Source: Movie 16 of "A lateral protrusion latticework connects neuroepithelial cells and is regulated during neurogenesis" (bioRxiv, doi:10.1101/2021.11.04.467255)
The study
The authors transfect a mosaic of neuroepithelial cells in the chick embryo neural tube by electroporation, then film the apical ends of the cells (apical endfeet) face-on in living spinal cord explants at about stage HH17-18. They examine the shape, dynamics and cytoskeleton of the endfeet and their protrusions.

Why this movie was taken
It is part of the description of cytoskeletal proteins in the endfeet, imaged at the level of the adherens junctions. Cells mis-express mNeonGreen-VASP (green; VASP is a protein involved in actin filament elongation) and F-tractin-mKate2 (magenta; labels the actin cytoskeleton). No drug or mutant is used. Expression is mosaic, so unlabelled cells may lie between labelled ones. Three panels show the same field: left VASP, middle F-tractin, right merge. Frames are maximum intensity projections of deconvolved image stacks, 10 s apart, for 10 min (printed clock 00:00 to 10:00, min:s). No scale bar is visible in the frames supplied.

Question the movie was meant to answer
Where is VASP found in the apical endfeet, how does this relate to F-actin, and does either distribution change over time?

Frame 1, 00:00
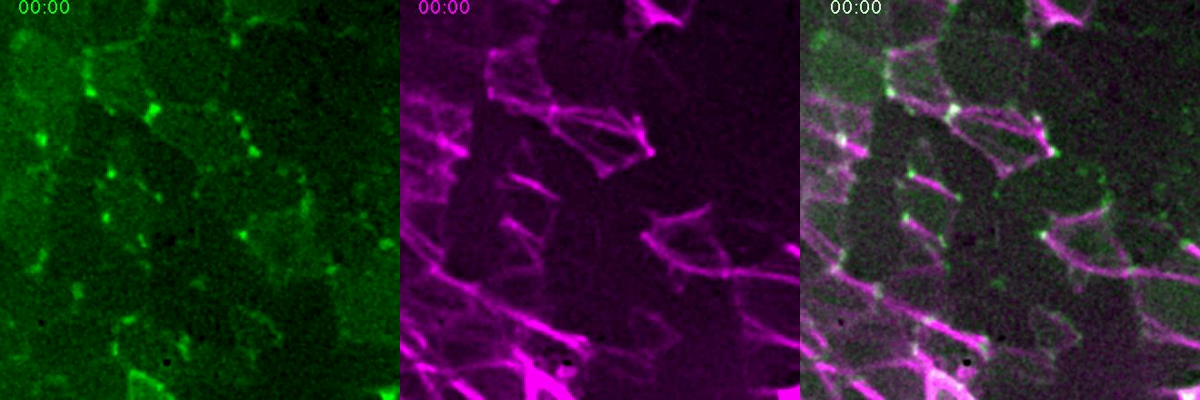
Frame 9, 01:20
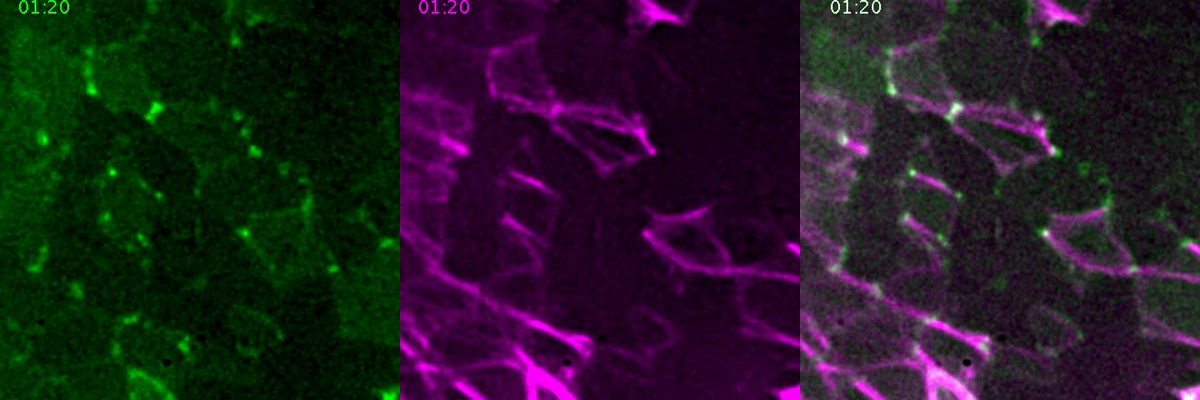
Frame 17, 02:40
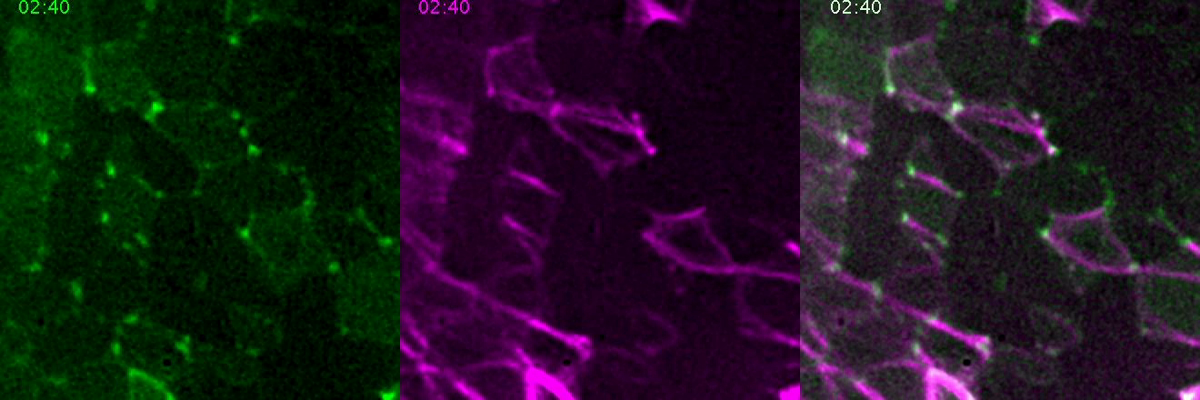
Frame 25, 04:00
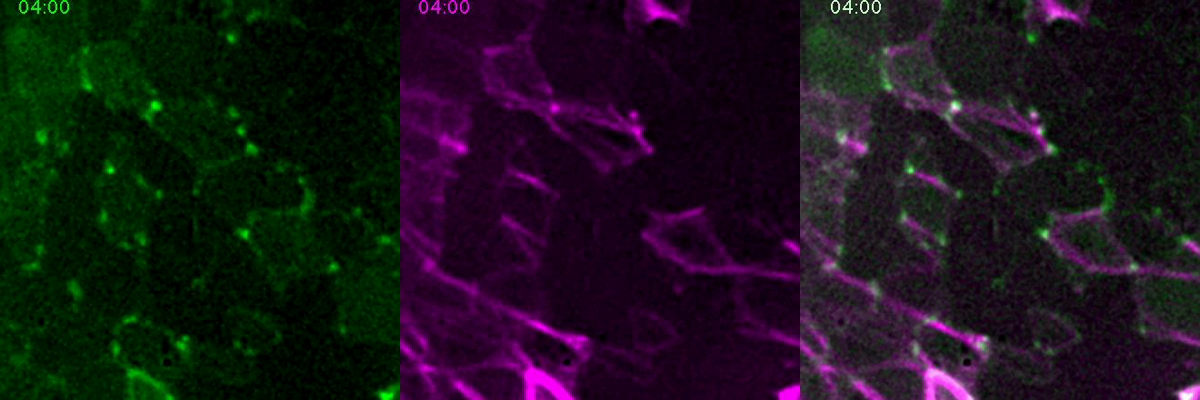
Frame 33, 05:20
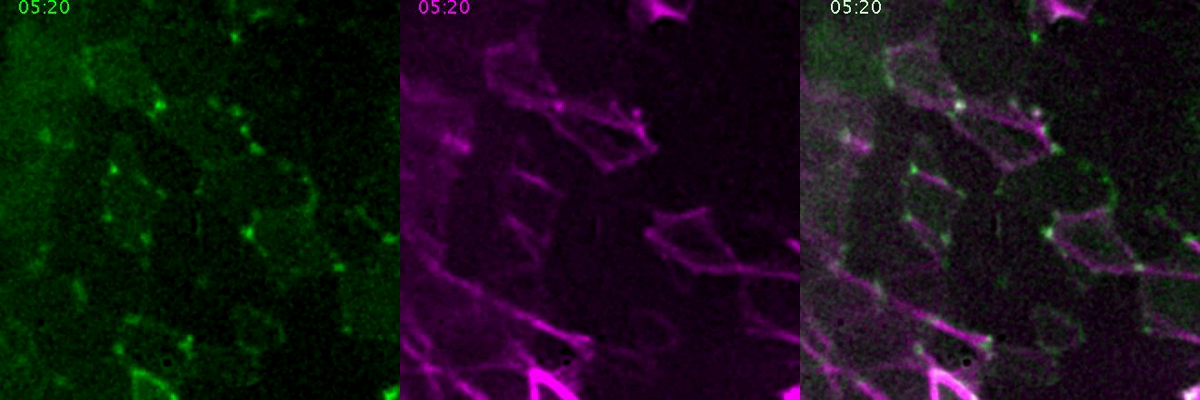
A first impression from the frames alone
The strongest actin cables share an orientation across separate endfeet, suggesting planar-polarised junctional actin. The two small-endfoot bundles, the long cable crossing several cells and major cables of two other endfeet all run along roughly one diagonal, while borders crossing that direction are often faint. The notes treat the unevenness within a single cell. Here it appears to recur in cells separated by unlabelled territory. From other work, planar cell polarity can align junctional actomyosin during neural plate bending; whether such alignment operates in this later spinal cord is an inference. The body axis is not marked, and mosaic expression means that a border is brighter when both neighbours are labelled, which could mimic polarity.

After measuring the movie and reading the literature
Bright actin cables align across neighbouring spinal-cord cells
In small fields from two live movies of the closed chick spinal cord, actin along cell borders is stronger on borders running in one shared direction (about two-fold in 19 hand-traced cells, about 1.3-fold in an automatic check), but the body axis is unmarked and the cause is untested.

Neuroepithelial cells of the closed spinal cord meet at their apical ends through a belt of adherens junctions lined by actin. The first reader noticed that the strongest actin cables in separate endfeet run the same way. In Movie 16 they do, but why cannot be tested here: no body axis, myosin signal, laser cut or polarity perturbation is available.

F-tractin ridges have nematic order 0.54 about an axis tilted roughly 26 degrees down to the right, against 0.15 for VASP in the same field and 0.02 for background. I hand-traced 36 borders of nine endfeet, taking the reference axis from border geometry alone. Aligned borders carry 2.2 times the actin of crossing ones (within-cell permutation p=0.0014), and border length does not explain it. Nine of nine cells lean the same way and no single cell drives it. After correcting for shape, seven of nine actin axes fall within 30 degrees of their mean; the elongated endfoot and the one below the arc do not.

Hand tracing was unblinded, so I repeated the test with borders found in the green channel only. The direction holds but the ratio is 1.26, with a confidence interval barely above zero early (0.01-0.27) and spanning zero late. Dilution by poorly labelled cells is expected, yet the two-fold figure should be read as an upper estimate.

The one comparable movie repeats it. Movie 15 has order 0.60 at 38 degrees, nine of ten cells of the same sign, p=0.0038, and an automatic ratio of 1.32 with interval 0.07-0.32. Its cells are also elongated along the axis, so shape contributes more there; one of twelve vertex-jitter repeats missed p<0.05.

The mosaic worry is largely, not wholly, met. Outside label is unrelated to border angle, and borders with dimmer outsides keep the bias; in the least-labelled half it weakens (p=0.029 and 0.085). Blur is unlikely because integrated signal keeps the bias and green does not, though noise is mildly anisotropic.

Straight cables with Ena/VASP at vertices suggest directional tension, an inference. Planar polarity, growth mechanics, or strain from bisecting and embedding the tube could each supply the direction.

Supplementary Fig. 2D shows these frames but the paper discusses only ENA/VASP at junctions. Aligned junctional F-actin is known in the open neural plate and actomyosin profiles in the neuropore. What remains new is the later stage, in two fields about 24 um wide. Phalloidin and phospho-myosin against a marked axis, in intact-fixed versus bisected unelectroporated tubes, would decide; no angular bias in intact tubes would refute it.

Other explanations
1. Mosaic doubling. For: actin rises with outside label (Spearman 0.44 in M16, 0.32 in M15), and in the least-labelled half the bias is weaker (p=0.029) or not significant (M15 p=0.085). Against: outside label is unrelated to border angle (0.03, 0.03); borders whose outside is greener-dim than inside keep the bias (p=0.0027, 0.0030), though green level is only a proxy for F-tractin label. Movie 15 cell a: border facing unlabelled tissue 106, near-parallel border facing a labelled cell 44. As main cause 0.12.
2. Cell elongation. For: Movie 15 cells are elongated along the axis (length-only order 0.46) and actin-length Spearman is 0.21. Against: M16 length-only order 0.24, actin-length -0.01; cells A, C, E, G have shape axes 50-65 deg but actin excess at 3-21. Contributes in M15; insufficient in M16.
3. Optics/deconvolution. For: the two axes are within 12 deg in image space, and frame-difference noise is mildly anisotropic in both (0.49 at 0 deg, 0.41 at 120). Against: widths differ little (11 vs 11.5 px; 9 vs 11), integrated signal keeps the bias (p=0.0007, 0.0027), green lacks it, other red images have order 0.08-0.27. About 0.08.
4. Strain from bisecting and collagen embedding (Methods): not excluded, 0.3.
5. Chosen 24-um crop, clone, boundary or constricting neighbour: not excluded, 0.2.
6. F-tractin or Ena/VASP mis-expression may thicken cables but gives no shared direction by itself.
7. Unblinded tracing inflating the size: likely in part, given 2.2-fold by hand vs 1.26-fold automatically.

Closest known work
Nearest: PMC4365487 (opened, passages): fixed mouse E8.5 neural plate; F-actin and Shroom3 are enriched on linearly aligned mediolateral junctions spanning several cells, and the Shroom3 pathway's polarity depends on Shroom3 and PCP. Same: more F-actin on aligned multi-cell junctions. Differs: open plate, known axis, whole population. It also summarises chick neural-plate work (Nishimura and Takeichi 2008; Nishimura 2012; originals not opened): Celsr1, Dvl2, Rock and pMRLC on mediolateral junctions.
PMC7895924 (opened, passages): mouse posterior neuropore has mediolaterally oriented apices and supracellular actomyosin profiles; apical orientation is lost in mosaic Vangl2 deletion. Differs: neuropore open.
PMC6918779 (opened, passages): closed mouse neural tube, DV-biased growth explained by global mechanical constraint without directional signalling; passages returned gave no junctional actin orientation.
PMC5653239 (abstract only): apical actin cable in delaminating chick/mouse cells; no planar orientation in the abstract.
PMC8995095 (source, passages).
Left as new: only the stage, i.e. a similar bias in two small fields after closure, axis unknown.

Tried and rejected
Border length: rejected for Movie 16 (-0.01), not fully for Movie 15 (0.21). Mosaic doubling as main cause: judged unlikely, not excluded. Directional blur: unlikely, small residual. Saturation, repeated frames, drift: negligible. One dominant cell: leave-one-out holds. VASP sharing the bias: not seen (green-angle -0.01 in Movie 16); ENA in Movie 15 leans to crossing borders (-0.37; automatic log-slope CI -0.20 to -0.05). Automatic border test: same direction but much smaller, and not separable from zero late in Movie 16. Orientation script first gave 90 minus the true angle; corrected. Could not test: embryonic axis, myosin, recoil, PCP dependence, intact unelectroporated tissue.

